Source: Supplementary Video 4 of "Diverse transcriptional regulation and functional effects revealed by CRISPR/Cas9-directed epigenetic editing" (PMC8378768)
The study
The authors use catalytically inactive Cas9 fused to the catalytic domain of the DNA methyltransferase DNMT3A, steered by guide RNAs, to place DNA methylation on the promoter of IGFBP2 in human cell lines, and test what this does to gene expression and cell behaviour.

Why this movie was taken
It is one of a set comparing single-cell-derived clones of the epithelial breast cancer line MCF7 (old batch), made with either control guides or IGFBP2 guides. This is clone 10, transfected with dCas9-DNMT3A and IGFBP2 guides 3 and 6 (label C10_sgRNA3,6, position 3); no control is shown here. Green: nuclei, H2B-Dendra2. Yellow: cell membrane, MARCKS-mVenus. Single panel, confocal time-lapse, 25x water objective, one image every 12 min; the printed clock (h:min) runs from 00:00 to 14:36. The last frame, at 14:36, is blank apart from the labels. Scale bar 100 µm.

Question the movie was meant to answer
How do the cells of this clone move, what shape do they take, and do they divide over about 14 h?

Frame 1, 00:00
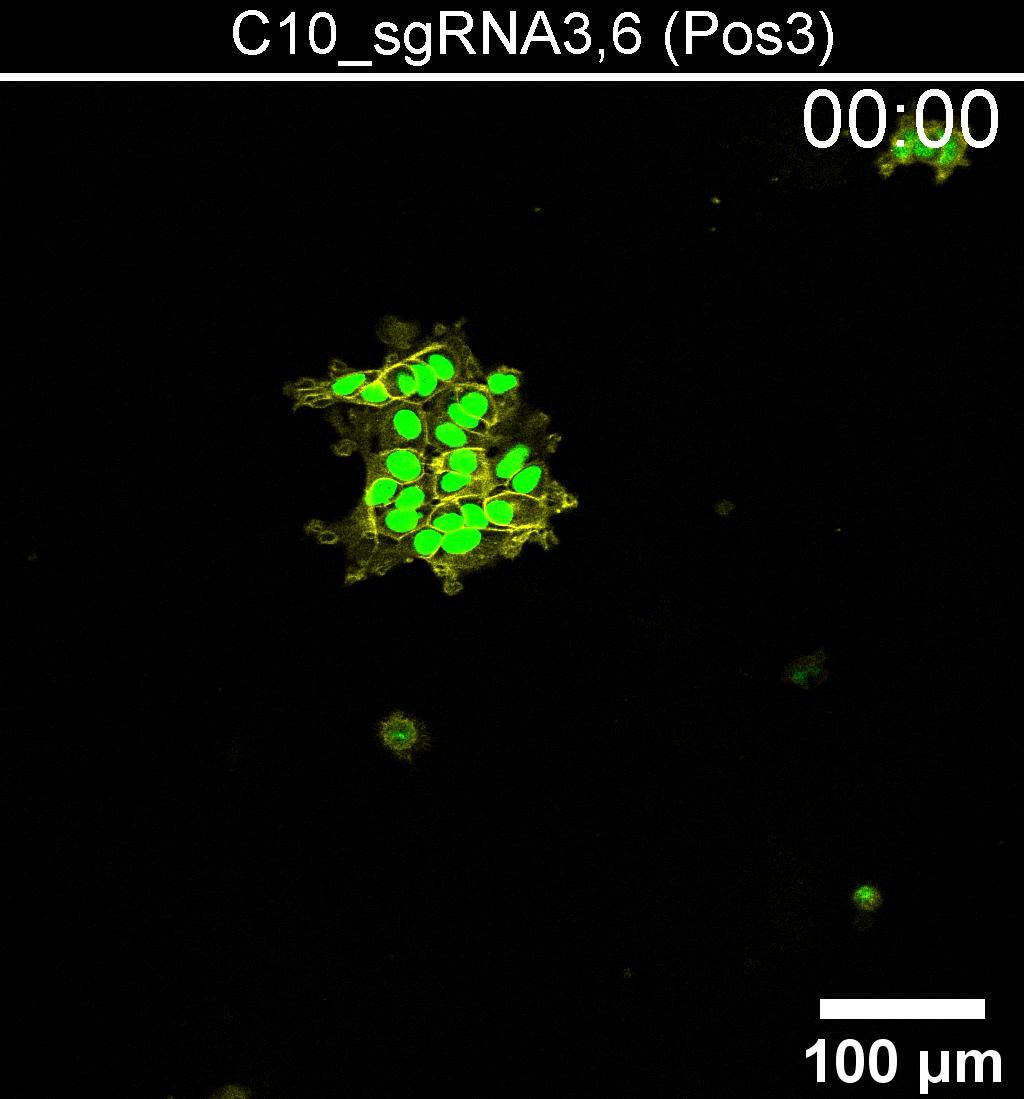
These MCF7 cells are living as an epithelial island: about two dozen cells hold together in a colony roughly 170 µm across, with empty substrate around it. MCF7 cells normally adhere through E-cadherin junctions linked to actin, and cells at the free border push out actin-driven protrusions while their neighbours hold them back. MARCKS-mVenus reports plasma membrane, so the bright lines between nuclei are probably apposed lateral membranes, while the dim sheets at the rim are thin, spread cytoplasm. The rim is active in appearance, with lobed ruffles or blebs around much of the perimeter and finger-like extensions from one corner cell, but no single leading front.

H2B-Dendra2 marks chromatin. The island's nuclei are smooth ovals, consistent with interphase; I see no clear metaphase plate or separating chromosome pair there. Some nuclei overlap, suggesting crowding or partial stacking.

The isolated cell below the island is different: it is round, fringed by fine MARCKS-marked fibres, and its faint H2B is a short bar. It is probably rounded for mitosis on its retraction fibres, with most chromatin outside the focal plane. A few other small, faint cells may be poorly attached, dying or out of focus.

IGFBP2 binds insulin-like growth factors and, in other work, also influences adhesion and migration through integrins. The movie asks whether this clone, targeted for IGFBP2 promoter methylation, stays cohesive, migrates or divides. Without a control here, nothing can yet be attributed to the editing.

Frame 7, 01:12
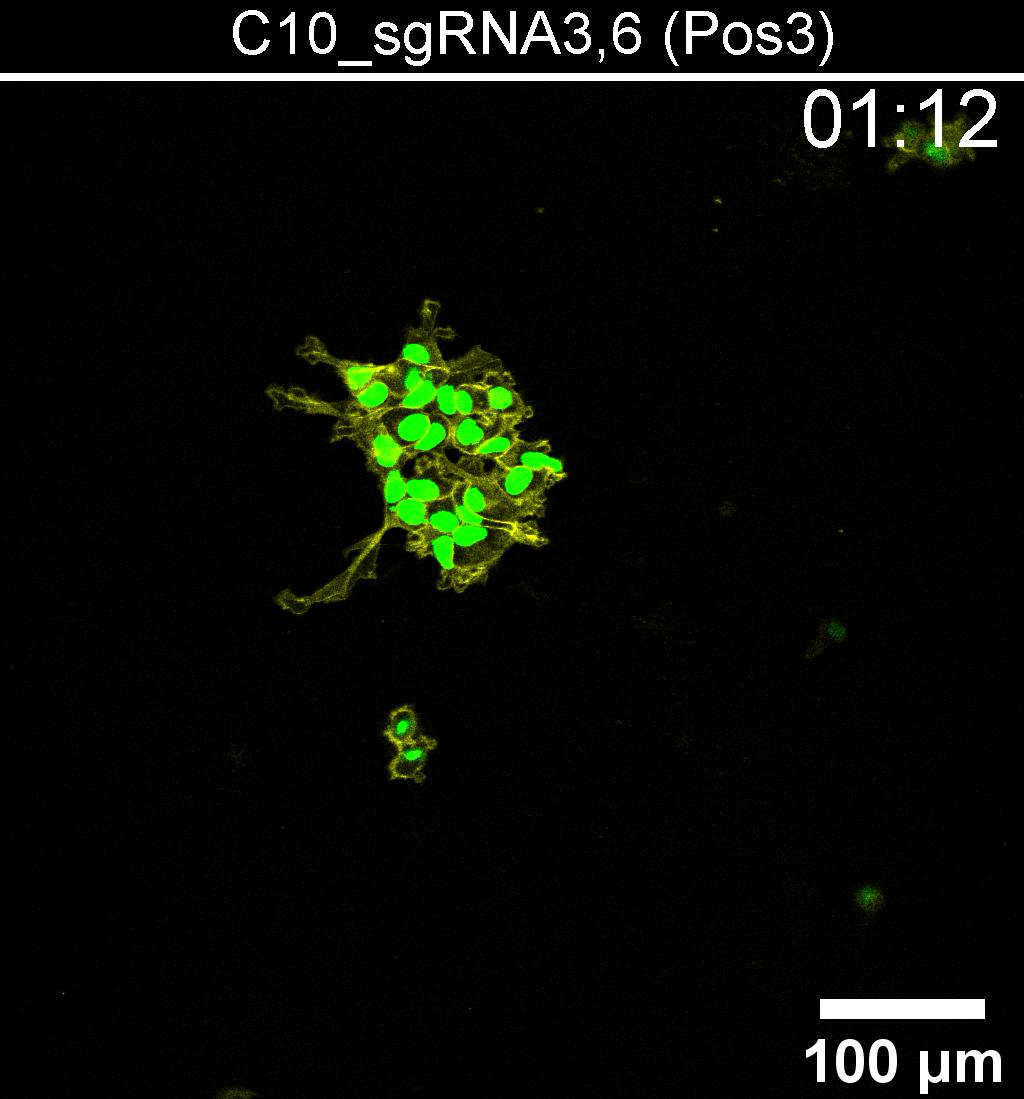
The isolated cell below the colony divides, so at least one cell outside the island is proliferating. It stays rounded on its fringe of fibres with faint H2B until 00:24, appears as two bodies by 00:36, and by 01:12 forms two touching daughters, each with its own MARCKS-marked outline and a small, bright chromatin mass. This is probably cytokinesis followed by respreading, with chromatin still compact. The H2B brightens as the daughters flatten, so most of the mother's chromosomes were probably out of the focal plane while it was round.

The colony stays cohesive but is far from static. One border cell turns a broad sheet into a stalk about 80 µm long with a ruffled tip, while its nucleus stays within the group. Rac- and Arp2/3-driven actin probably advances the tip as adhesions and neighbour contacts hold the rear. Nuclei also change neighbours from frame to frame, implying that junctions remodel without cells leaving. I see no division inside the island.

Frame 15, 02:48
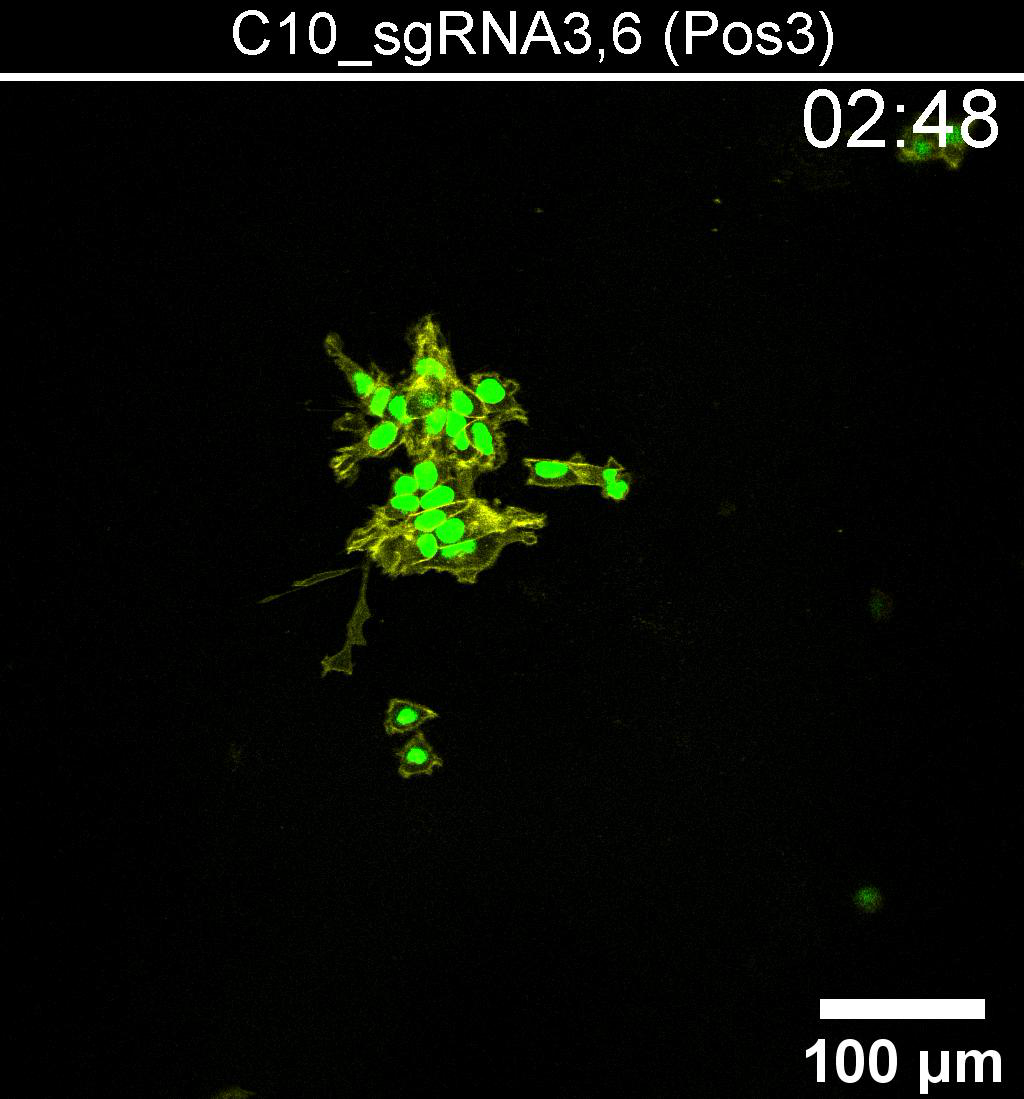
The island is losing cohesion: two cells break away together, and the remaining colony pulls into two clusters joined by a narrow waist. One border cell leads, its nucleus advancing about 45 µm in 96 min. A gap opens behind it and its follower by 02:00, and by 02:12 the pair is free, still joined as a short train. Traction at the leader probably exceeded the strength of the rear junctions while leader-follower contact held. This corrects my earlier view that junctions remodel without cells leaving. The leader's nucleus becomes lobed, perhaps squeezed by actomyosin, though early nuclear damage is possible.

The long-stalked cell forks near its tip around 02:00; the newer branch grows toward the daughters while the old one thins, suggesting competition between protrusions.

The daughters flatten and their H2B-marked nuclei enlarge, consistent with chromatin decondensing in early G1. In the upper cluster, one nucleus now looks dim and mottled: it may be rounding for mitosis or simply out of focus.

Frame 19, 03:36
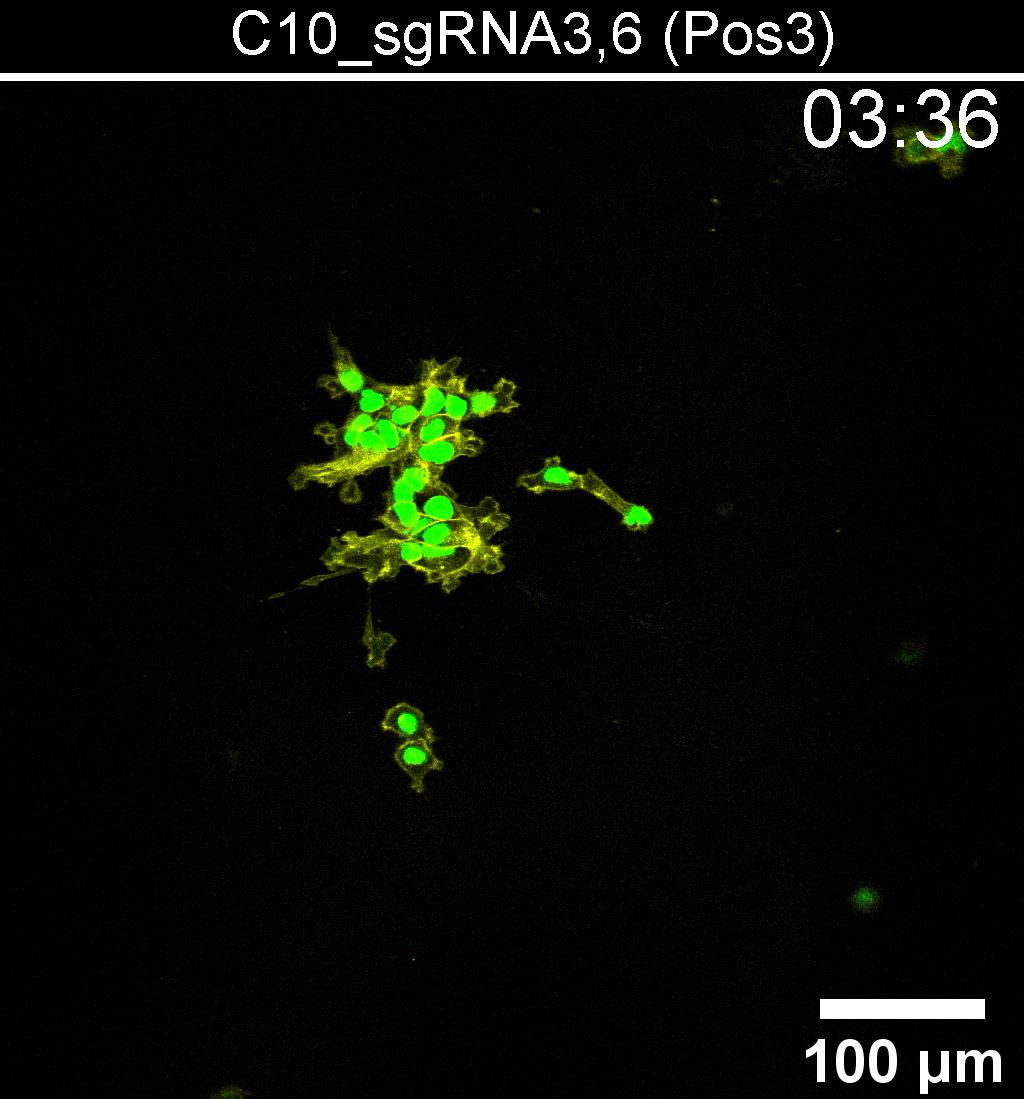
The colony stalls partway through splitting. The upper cluster's tall outgrowth withdraws by about 13 µm, its nuclei shift about 5 µm toward the lower cluster, and a few more lie in the waist, but the waist itself stays about 40–50 µm wide. Actomyosin contraction through surviving junctions probably balances the outward pull at the borders, so neither closure nor separation is winning yet.

The detached pair is also in a tug-of-war. The leader's nucleus moves about 25 µm farther out, while the follower's advances until 03:24, then slips back by 03:36 as it extends ruffles toward the colony. The membrane between them stretches into a narrow strand, so follower polarity appears unstable.

The stalk's newer branch has stopped gaining: its sheet collapses to a small ruffled tip on a thread, probably from lost adhesion. The daughters renew broad contact. The mottled nucleus produced no visible division figure, which favours an out-of-focus nucleus over mitosis. A small H2B-positive speck beside the lower cluster at 03:12–03:24 could be a micronucleus or a cell fragment.

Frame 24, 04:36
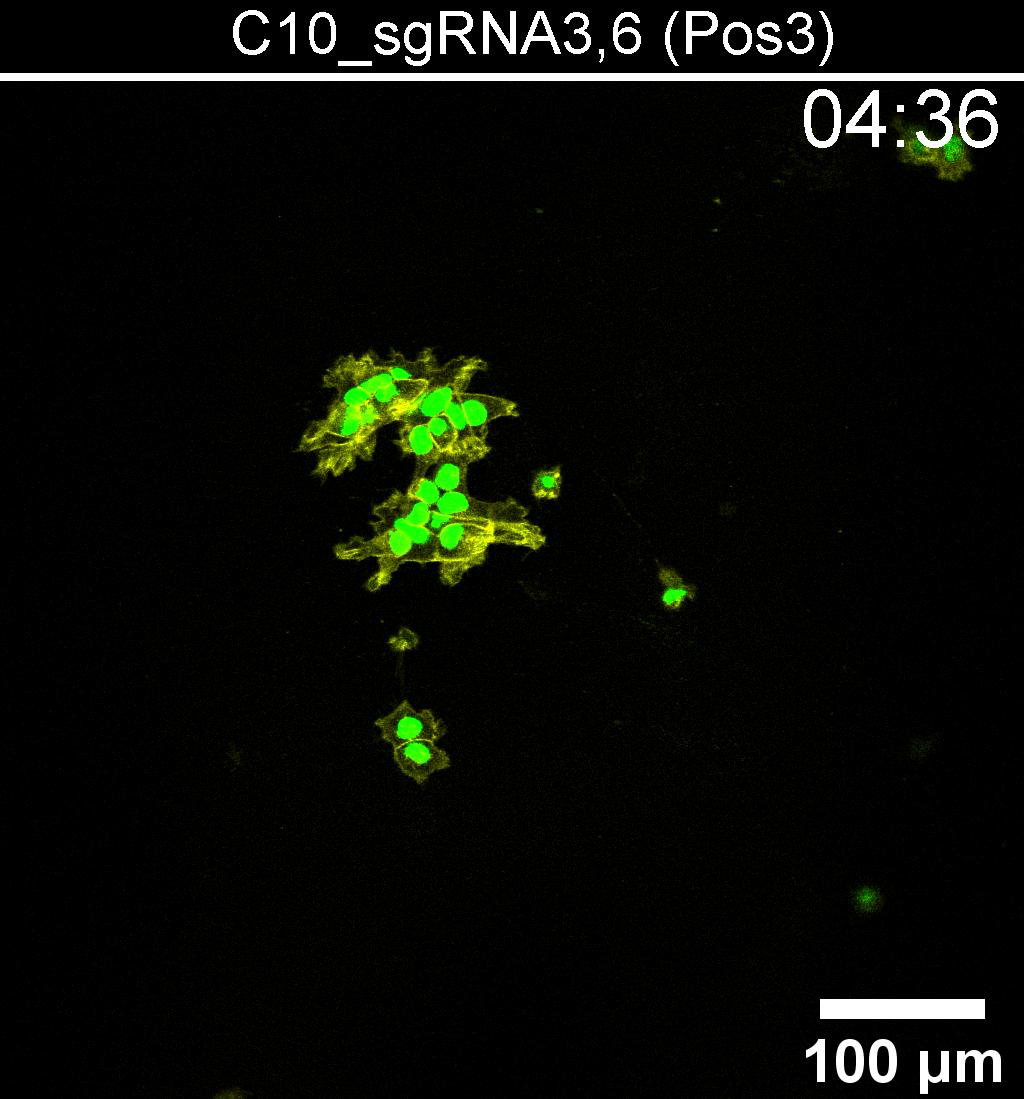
The detached pair now splits into two single cells that behave very differently. By 03:48 the strand between them has gone. The follower rounds into a compact, blebby body and stays near the colony, while the leader's nucleus travels about 55 µm in the hour, fast for MCF7. Its nucleus leads and a tapered tail trails, shrinking to a faint thread by 04:36. Actomyosin contraction probably pulls that rear in once adhesions release. The nucleus stays lobed as the cell moves, which fits deformation better than early death.

I was wrong that the stalk's newer branch had stalled: it widens again and meets the daughters around 04:12. It then loses its visible link to the colony, leaving a MARCKS-positive, H2B-free remnant, probably an anucleate cytoplasmic fragment torn off under tension. The older branch also withdraws.

The colony's balance tips toward separation: its waist thins from about 40–50 µm to 25–30 µm as a cleft deepens and nuclei regroup on either side, though membrane still bridges them. No division is evident; the doubled nuclei at 04:12 are motion blur.

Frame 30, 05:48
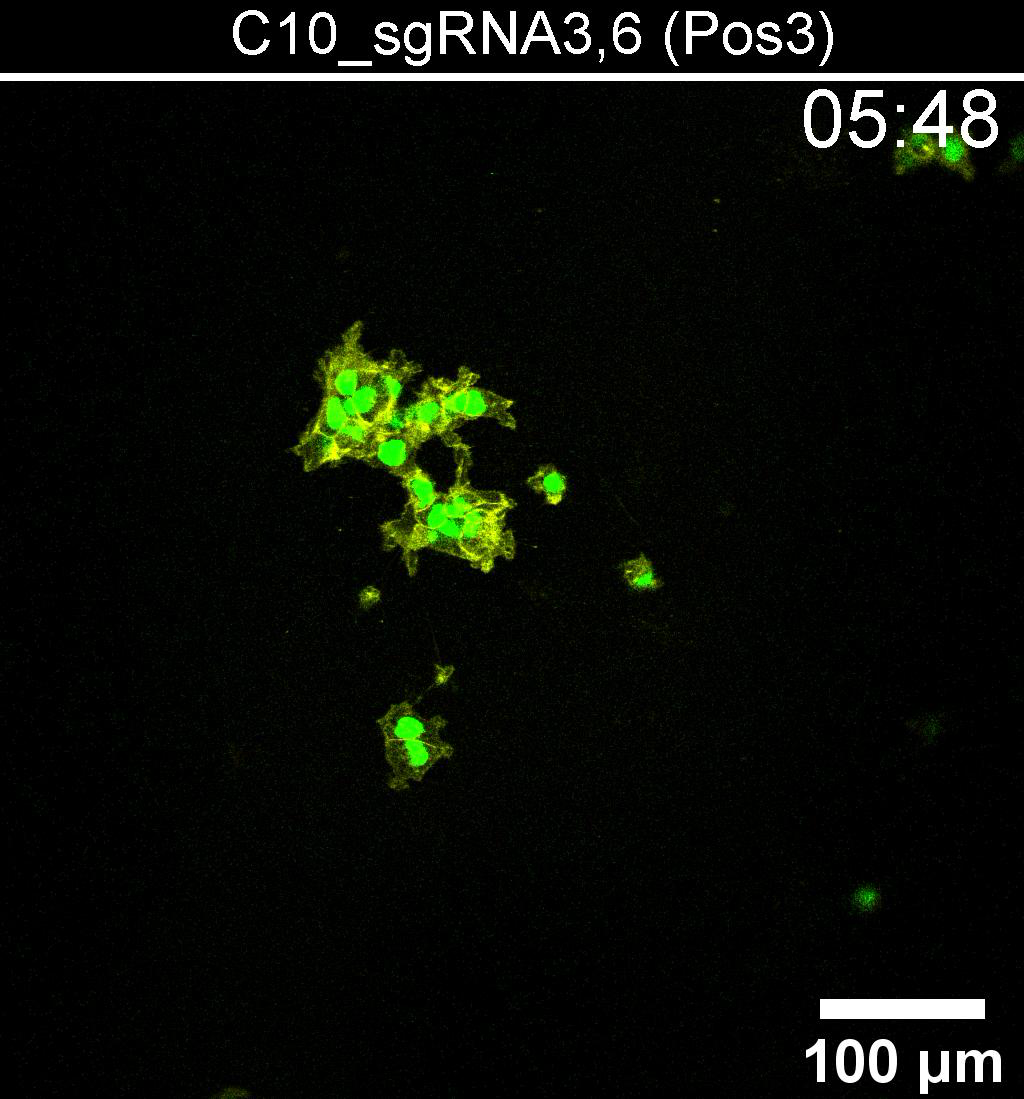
The colony breaks apart and then starts to reconnect. The membrane bridge between its clusters is lost by 05:00–05:12, but a border cell of the lower cluster then stretches into the gap. Its nucleus crosses about 20 µm to the upper cluster by 05:48, with a second nucleus trailing behind. A separate thin process also spans the gap. New cadherin contacts probably let traction pull these cells across, so separation here appears reversible.

The former leader loses its persistence: it drifts about 20 µm back toward the colony with a short, ruffled outline. Its H2B signal becomes patchy and multilobed, weakening my preference for simple deformation; nuclear damage or focal change remains possible. The follower briefly reaches the lower cluster but does not rejoin.

The H2B-free fragment keeps ruffling and shifts about 30 µm, briefly meeting the daughters, consistent with self-organizing actin in a cytoplast. The lower cluster sheds what looks like a second fragment around 05:12–05:24. The daughters stay paired, and I see no new division.

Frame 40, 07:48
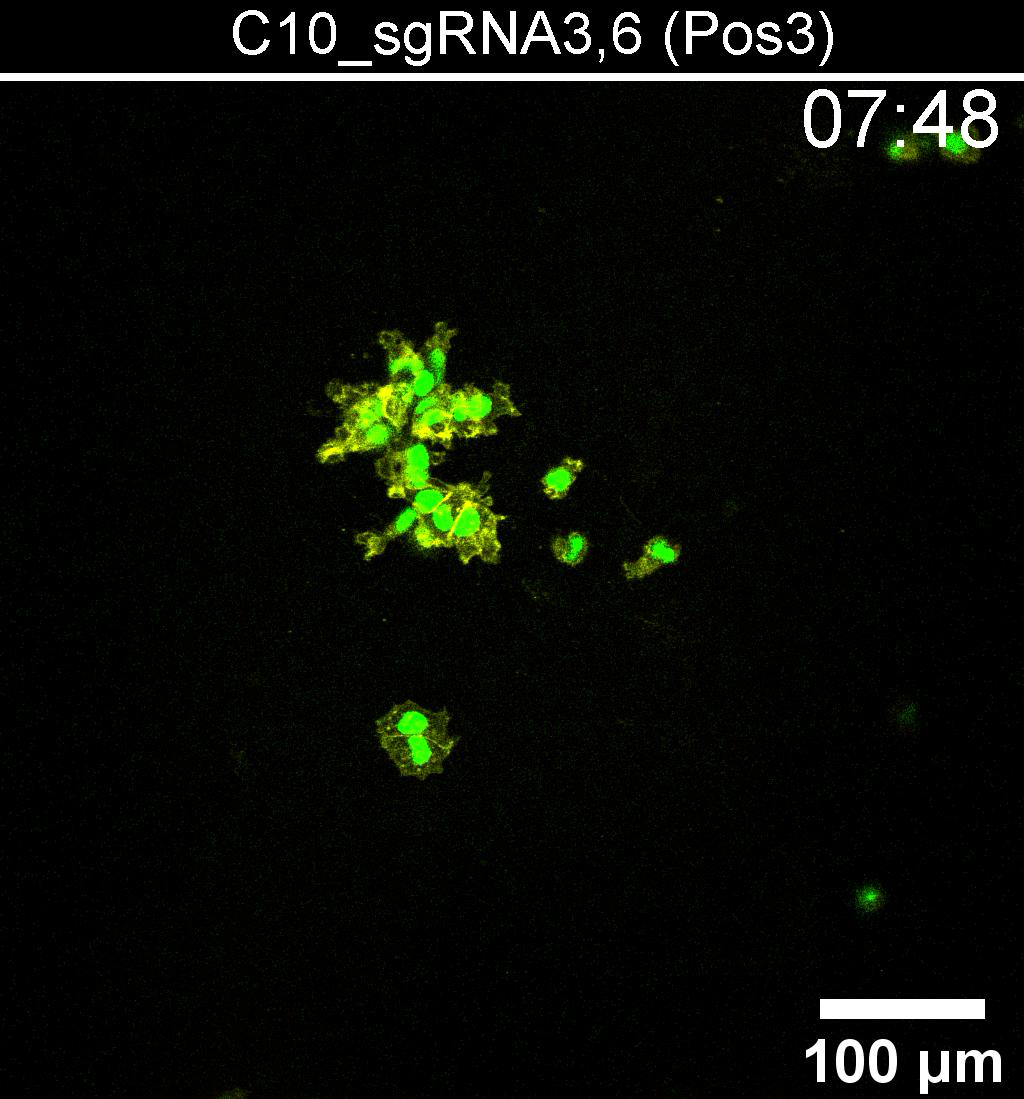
The colony keeps reconnecting its clusters while losing another cell from its edge. A cleft opens inside the upper cluster by 06:12 and closes by 06:48, and a file of nuclei links the two clusters, becoming a shorter, broader neck by 07:48. Traction through surviving cell contacts probably pulls these cells together.

On the opposite side, one cell's nucleus moves out of the lower cluster toward the follower by 06:48. The cell breaks from the colony around 07:24, briefly touches the follower, then stands alone and rounded by 07:48, so leaving is not limited to the first pair.

The leader now wanders, repeatedly changing shape with little net travel. Its chromatin alternates between solid and patchy, which favours squeezing or focal change over progressive damage.

The two H2B-free fragments appear to join by 06:12–06:24, and the resulting body spreads and branches toward the colony. By 07:12 it is no longer separate, perhaps absorbed into neighbours or lying against them.

The daughters remain paired, spread and nearly stationary, suggesting that stable mutual adhesion limits migration. I see no new division.

